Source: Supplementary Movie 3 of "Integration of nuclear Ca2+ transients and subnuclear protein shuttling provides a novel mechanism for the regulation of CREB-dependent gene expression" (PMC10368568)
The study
The authors use cultured rat hippocampal neurons and slices to study Jacob, a protein that carries signals from synaptic NMDA receptors to the nucleus. Earlier work showed that it is found in the nucleoplasm and bound to LaminB1 at the nuclear lamina. They ask how nuclear calcium relates to where Jacob sits inside the nucleus.

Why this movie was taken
To record calcium and Jacob together in one living neuron given LTP-type field stimulation (50 Hz for 18 s). Left: Fluo-4 AM, a calcium dye, brighter when calcium rises. Right: overexpressed Jacob fused to the red fluorescent protein CyRFP2. Both are false-coloured by intensity (bars 0 to 255, black/blue low, yellow/white high). Single confocal plane through the nucleus. The printed clock runs from -20 s to 60 s, 41 frames, so about 2 s apart; stimulation presumably starts near 0 s. The circle with + and - probably represents the stimulation chamber and its electrodes. Scale bar length not stated.

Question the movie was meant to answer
What do the calcium signal and the distribution of Jacob do before, during and after stimulation, and are they related?

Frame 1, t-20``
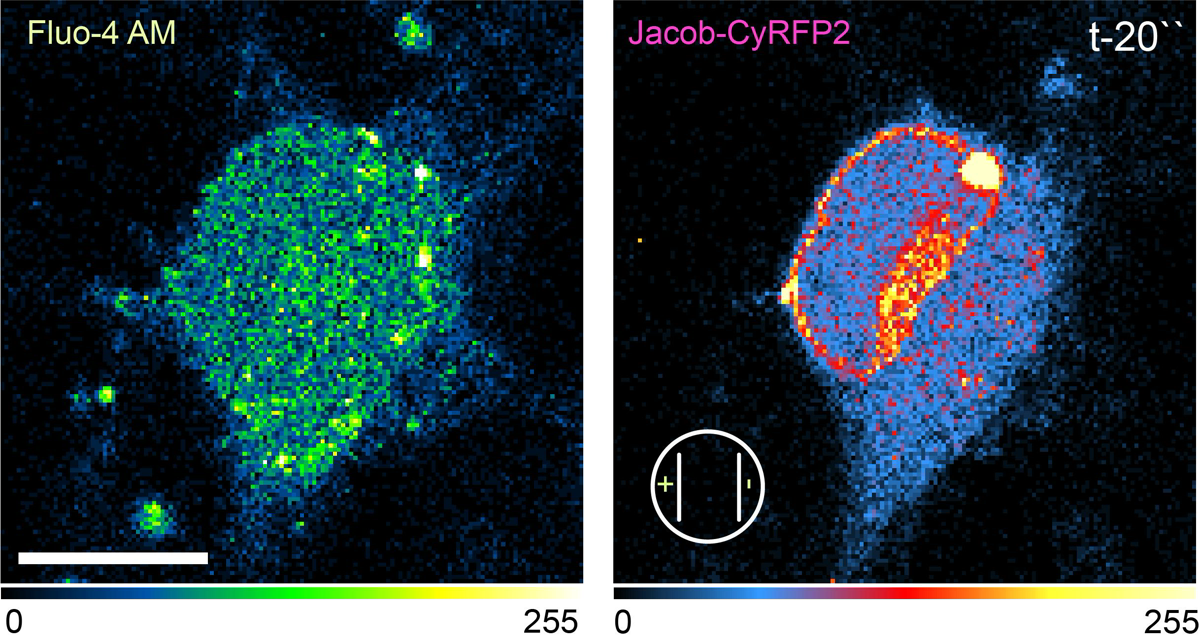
This hippocampal neuron is at rest, 20 s before stimulation, with calcium low and Jacob concentrated at the nuclear edge. In such neurons, synaptic NMDA receptors and voltage-gated channels admit calcium during firing. The rise can spread through the soma and into the nucleus through nuclear pores, probably helped by release from ER stores that are continuous with the nuclear envelope. Jacob carries NMDA-receptor signals to the nucleus, where earlier work found it free in the nucleoplasm and bound to LaminB1. The 50 Hz train will test whether a calcium rise shifts the balance between these two pools.

At baseline, Fluo-4 is dim and grainy across soma and nucleus with no clear boundary between them, so neither compartment holds an obvious calcium excess. The few bright spots toward the cell edge are probably dye trapped in organelles rather than local calcium signals. Jacob-CyRFP2 outlines the nucleus as a thin rim, consistent with lamina binding, while the nucleoplasm and cytoplasm hold a weaker, diffuse pool. The broad band on the nucleus's cytoplasm-facing side is probably envelope cut obliquely or folded. The saturated clump at the rim could be an overexpression aggregate, so it is a poor guide to how the mobile protein behaves.

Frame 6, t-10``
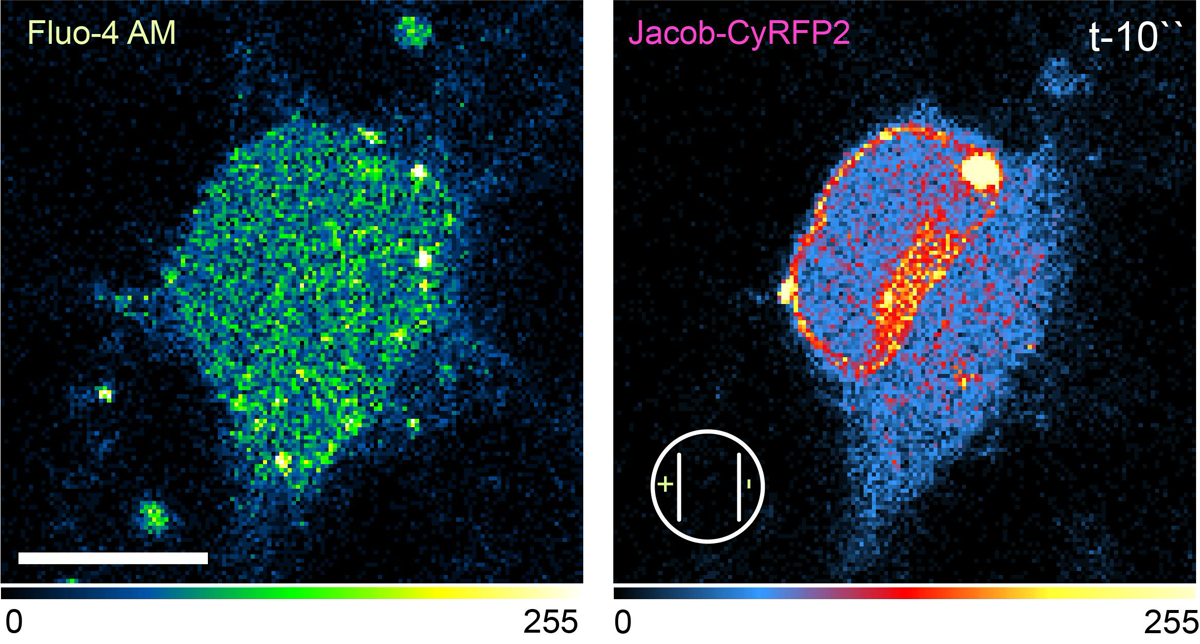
The neuron stays at rest, and neither calcium nor Jacob visibly changes over these 10 s. Fluo-4 keeps the same low, even level in soma and nucleus, varying only with pixel noise, so no large spontaneous burst reached the cell body. Single action potentials could still be missed, because their small calcium transients can decay between samples taken 2 s apart. The brightest Fluo-4 spots near the cell edge persist almost in place, which favours dye held in organelles over brief calcium release events.

Jacob's rim, the broad band and the weaker nucleoplasmic pool also hold steady, with only slight flicker in the band. This means the lamina-associated and free pools are balanced at resting calcium, though individual molecules may still be exchanging between them unseen. It also shows that imaging alone is not noticeably stripping Jacob from the rim, at least over this short baseline.

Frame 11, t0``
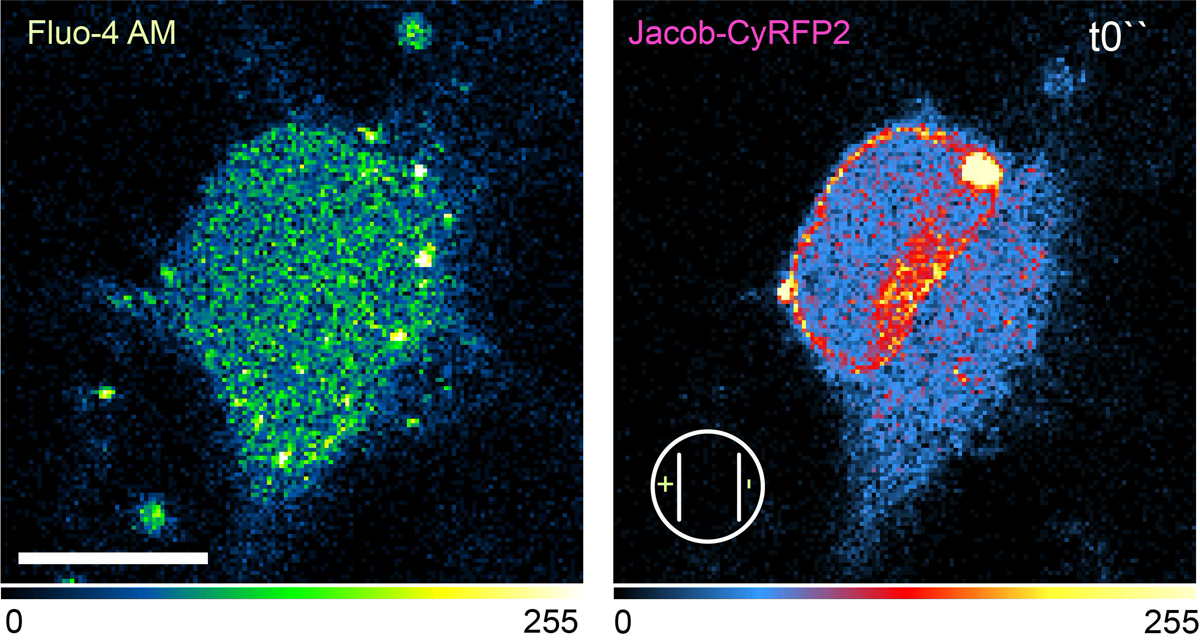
The neuron reaches the presumed start of stimulation still at resting calcium. Fluo-4 stays low and even across soma and nucleus, so the frame at 0 s was probably taken before the train began, or before enough calcium had entered to register. At 50 Hz, calcium would be expected to build up within a second or so, because spikes arrive every 20 ms, much faster than the soma can clear calcium. A response should therefore appear in the next frame or two.

Jacob also keeps its resting layout of lamina rim, envelope band and weaker nucleoplasmic pool. The band may be slightly dimmer than 10 s ago, but the nucleoplasm does not brighten in return, so this looks more like mild bleaching, focus drift or flicker than release from the lamina. With 20 s of quiet baseline in both signals, any later redistribution of Jacob will have to be clearly larger than this slight fading, and its timing can be compared with the calcium rise.

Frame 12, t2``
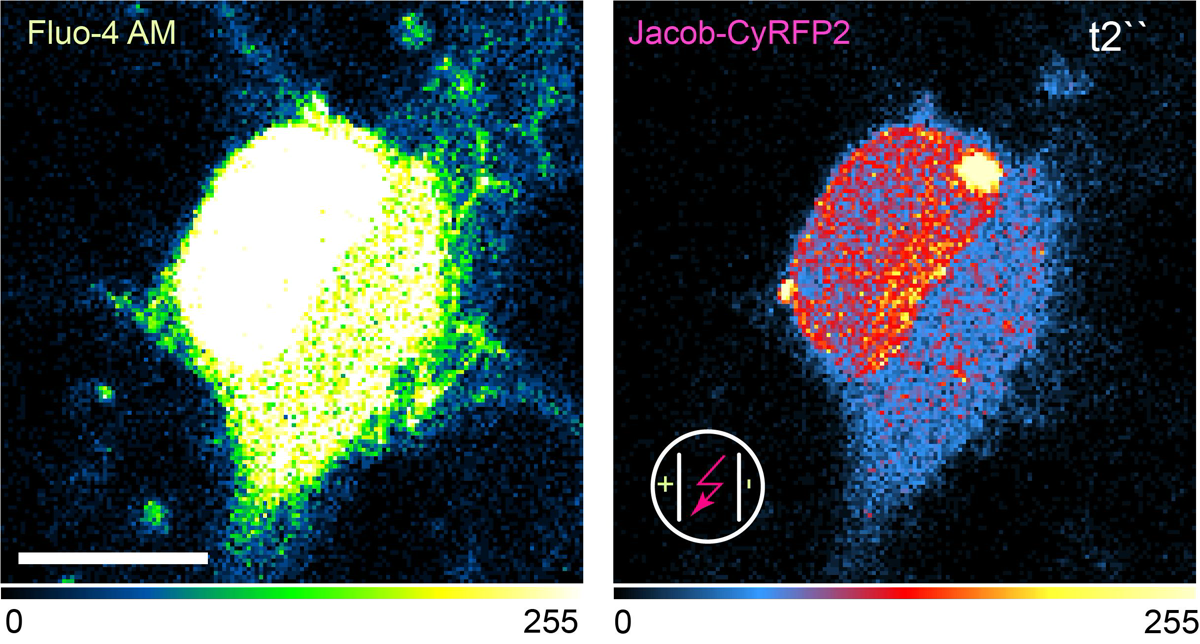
The stimulus is now on, and within one 2 s sample calcium floods the neuron while Jacob begins leaving the nuclear lamina. Fluo-4 nearly triples in the soma, rises in the neurites and saturates across the nucleus, so calcium has reached the nuclear interior, probably after entry through voltage-gated channels and NMDA receptors. The nucleus outshining the cytoplasm need not mean more calcium there: organelles exclude dye from part of the soma, Fluo-4 can behave differently in nuclei, and saturation hides the peak.

The rim and the envelope-side band have each lost roughly half their excess over the nucleoplasm, which has brightened by about half, while the clump stays put. Fluo-4 bleed-through could add some signal, and may explain the slight cytoplasmic rise in the Jacob channel, but added light cannot erase the rim. Nuclear Jacob in this plane rises by more than a quarter, so protein probably also comes off the lamina above and below the plane. The cytoplasm loses none, so release fits better than rapid import, although import is not excluded. Calcium probably weakens Jacob's lamina binding, directly or through a sensor, but 2 s sampling cannot show which change came first.

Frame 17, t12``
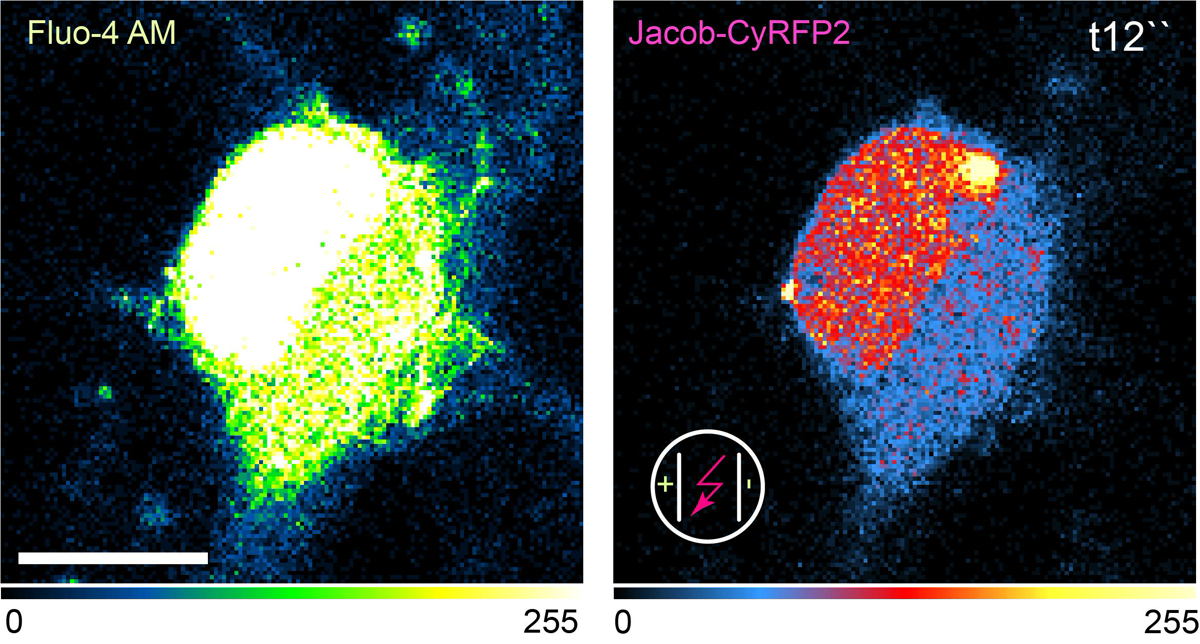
Jacob finishes its move into the nucleoplasm by about 6 s of the train, then stays there while stimulation continues. Rim and envelope-side band give up their excess together, about 80% gone by 4 s and nearly all by 6 s, as the nucleoplasm climbs to almost twice its resting brightness and then holds. Both lamina regions therefore release Jacob at a similar pace, set perhaps by unbinding and perhaps partly by diffusion, since free protein should cross a nucleus within a second or a few. Two round pockets stay poor in Jacob, one near the clump and one at the opposite rim. They stand out because the nucleoplasm around them has filled, as expected of nucleoli or envelope folds. The pocket near the clump returns to about its resting level although Fluo-4 there is saturated, so dye bleed-through contributes little to the nuclear gain.

Calcium is already edging down in soma and neurites, perhaps because spikes begin to fail and channels inactivate while pumps and exchangers clear it. Nuclear Fluo-4 remains almost wholly saturated, so a modest nuclear decline could be hidden. Objects outside the cell also dim steadily and the clump's saturated core shrinks, so the focal plane is probably drifting and may exaggerate the fall in thin neurites. Calcium peaking before Jacob finishes moving fits calcium as the trigger, but does not prove it.

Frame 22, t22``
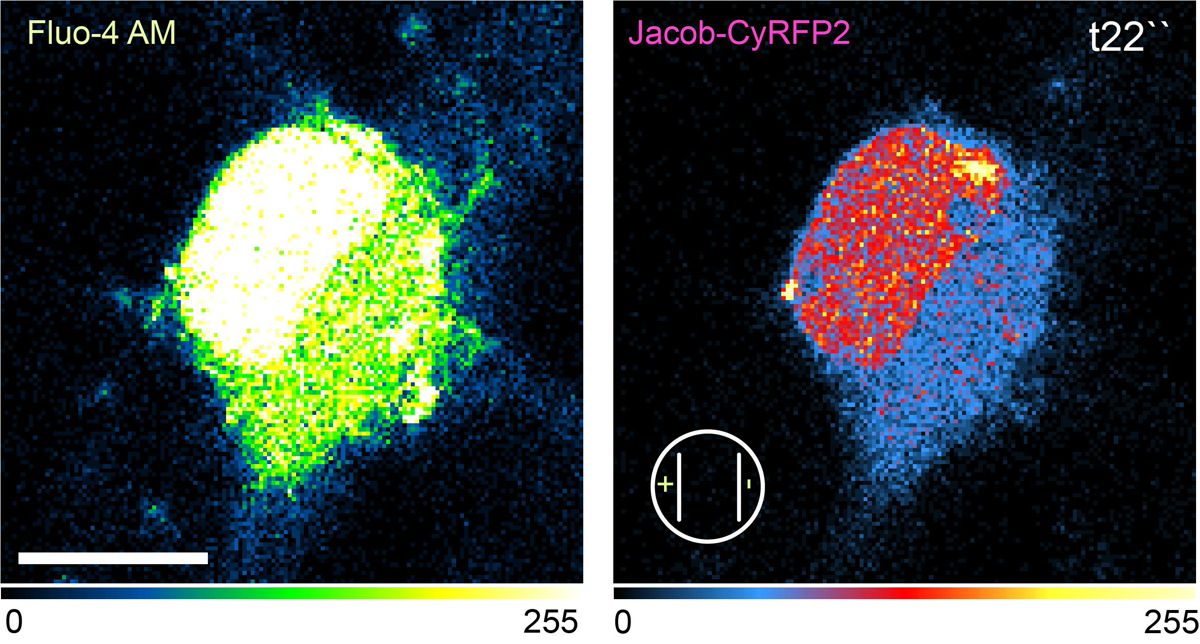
The 50 Hz train ends between 18 and 20 s, yet calcium stays high and Jacob stays in the nucleoplasm. Cytoplasmic Fluo-4 drifts down only slightly through the late train, with no sharp drop at the end. Slow clearance by pumps and exchangers, calcium released back from loaded mitochondria, or continued network firing could each sustain it, and high-affinity Fluo-4 can lag once near saturation. More nuclear pixels now fall below the ceiling, suggesting nuclear calcium has begun a slow decline, though bleaching may contribute.

Jacob has barely begun to rebuild its rim and has not restored the envelope band. Slow rebinding is a less likely reason than persisting calcium: in another neuron recorded by the same authors, the rim disperses for single frames with no stimulation marked and is mostly restored within about 6 s. The nucleoplasm dims by somewhat under a tenth from its plateau, probably through bleaching and focus drift. The large clump keeps shrinking in step with objects outside the cell, so it is leaving the focal plane rather than visibly losing protein. The Jacob-poor pocket beside it, already clear at 12 s, persists.

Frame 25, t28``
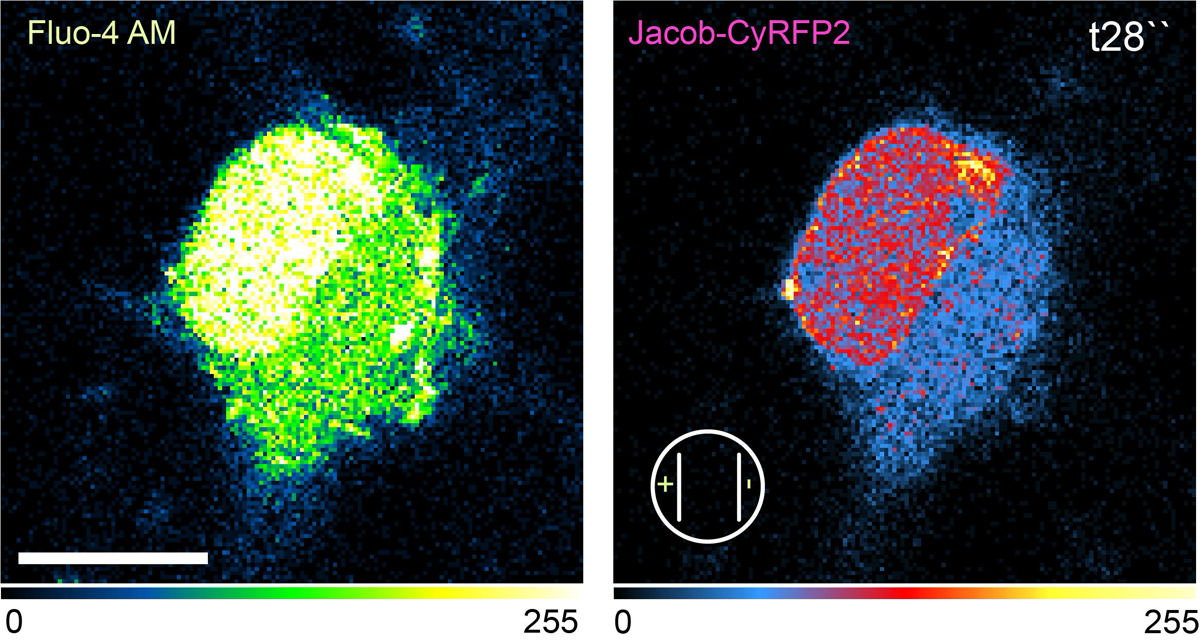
The neuron now clears calcium abruptly, and Jacob begins to return to the nuclear edge. After a slow decline since early in the train, Fluo-4 drops together in processes, soma and nucleus between 26 and 28 s, by about a quarter in the processes and a seventh in the soma, while about half of the saturated nuclear pixels fall below the ceiling. Objects outside the cell show no such step, so neither bleaching nor the continuing focus drift explains it. A shared drop some 8 s after the train could mean that after-discharge or network firing had been feeding calcium in and has just stopped, leaving pumps and exchangers to clear it; that is a guess, because firing was not recorded. Saturation still hides when nuclear calcium began to fall.

By 28 s Jacob forms a broken line along the rim and the cytoplasm-facing envelope. The rim keeps its brightness while the nucleoplasm falls by about a tenth and the cytoplasm by less. This favours free nuclear protein rebinding the lamina over uniform bleaching, though the focal plane is still drifting and may sharpen or hide parts of the envelope. The rim starts to reform as nuclear Fluo-4 leaves saturation and is still far above baseline, so release is reversible without full calcium recovery.

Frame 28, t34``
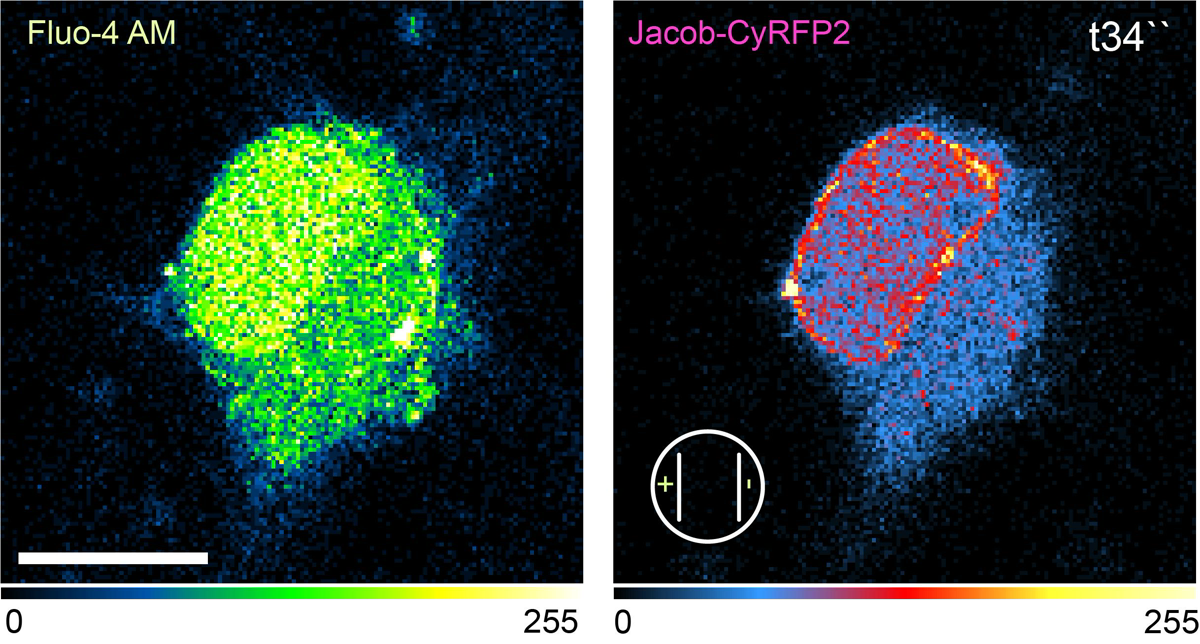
Jacob rebuilds more of its lamina rim as the neuron keeps clearing calcium. The broken line of 28 s fills in on both sides of the nucleus and is nearly continuous by 32 to 34 s, yet its contrast with the nucleoplasm is still less than half recovered. The rim holds its brightness while the nucleoplasm thins by over a tenth and cytoplasmic Jacob holds steady. Free nuclear Jacob probably rebinds sites, perhaps LaminB1, that calcium had made unfavourable.

Nuclear Fluo-4 now lies mostly below saturation, so its decline is readable: it falls in nearly equal steps to 32 s and then a little more slowly, with the soma dimming too, as expected if pores link them. Nuclear dye has lost nearly half of its visible rise, much the same fraction as Jacob's rim has regained. That suggests Jacob follows falling calcium in a graded way rather than only staying off the lamina above a high threshold.

The large clump has narrowed into a line merging with the rim. Objects outside the cell are dimmest around now, so the focal plane is probably near its greatest displacement. The clump's shape and the envelope band's absence may therefore partly reflect a different slice through the nucleus.

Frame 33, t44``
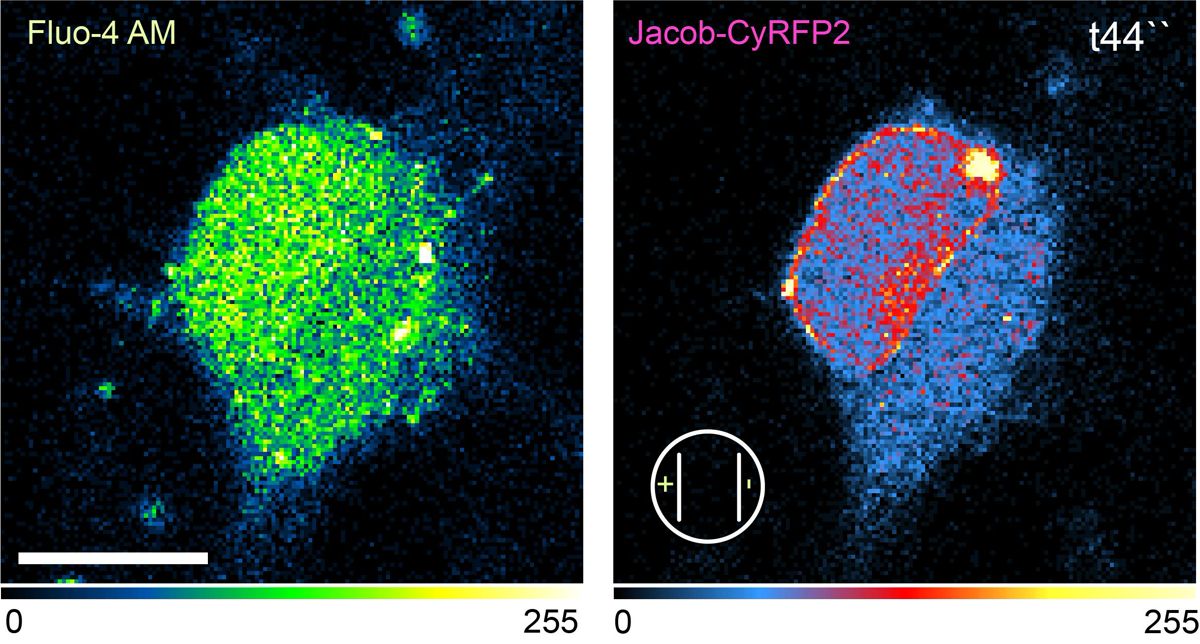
The neuron keeps draining nuclear calcium steadily, and Jacob returns part of the way to its resting layout, then levels off. Nuclear Fluo-4 falls by about a fifth between 34 and 44 s, without a distinct step, while the soma dims less, so the boundary between them fades. That fits the nucleus emptying through its pores into a cytoplasm where pumps and exchangers now work more slowly. Nuclear dye remains about twice its resting level, while the soma has lost most of its rise.

Jacob's rim becomes a thin, nearly continuous line, but its contrast stops improving at about 38 s, roughly 60% of the way back, and the nucleoplasm stays richer relative to the cytoplasm than before the train. Some Jacob therefore probably remains free. From 36 s the large clump reappears at its old place and soon saturates, the cytoplasm-facing band widens, and dimmed objects outside the cell brighten again. Together these show the focal plane moving partly back toward its original level, so the band's sudden return and the clump's are probably largely refocusing. The rim's return began before this shift, so it is not just refocusing.

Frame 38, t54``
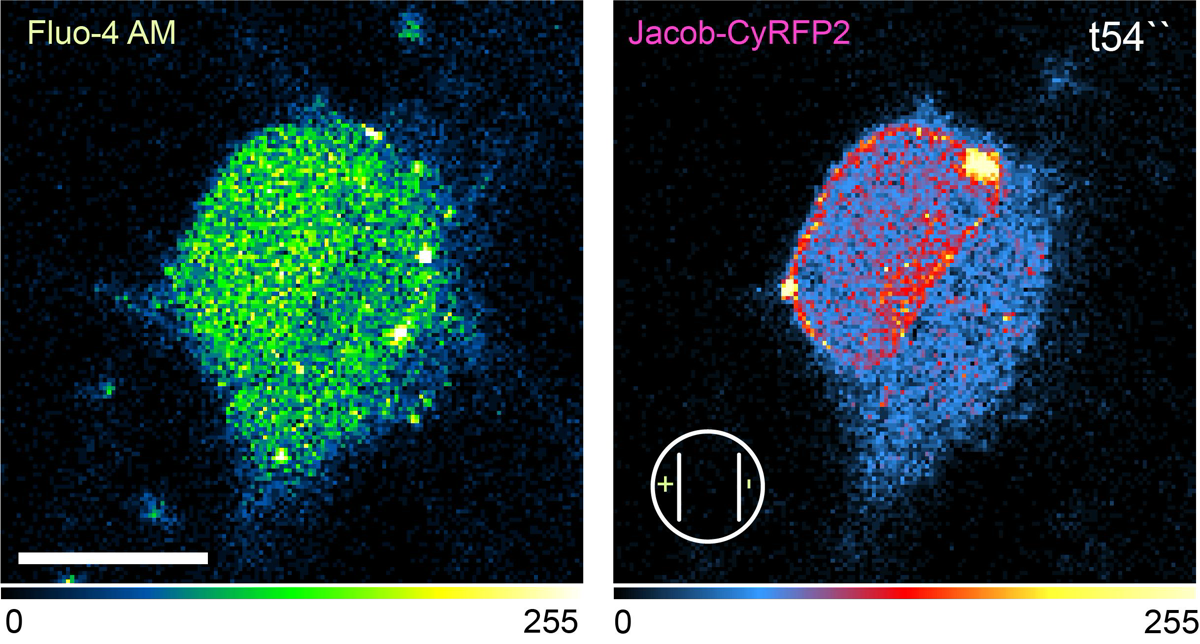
The neuron continues a slow recovery: calcium keeps easing down while Jacob holds a partly restored layout. Nuclear Fluo-4 falls by about a sixth from 44 to 54 s and remains well above rest, while the soma falls by about a tenth and approaches its pre-stimulus level. Pumps and exchangers probably work more slowly as calcium falls, while mitochondria may return calcium they took up during the train.

Jacob keeps its thin rim and a cytoplasm-facing band that is clearly weaker than at rest. Rim and nucleoplasm both fade slightly, so bleaching or small focus drift fits better than renewed release. The rim's contrast with the nucleoplasm stays close to 60% of the way back although nuclear calcium keeps falling, so the last part of Jacob's return does not simply follow the dye. Residual nuclear calcium may keep some Jacob free, some sites may rebind slowly, or the focal plane may not have fully returned. High-affinity Fluo-4 also compresses high concentrations, so free calcium may have dropped much further from its peak than the dye suggests.

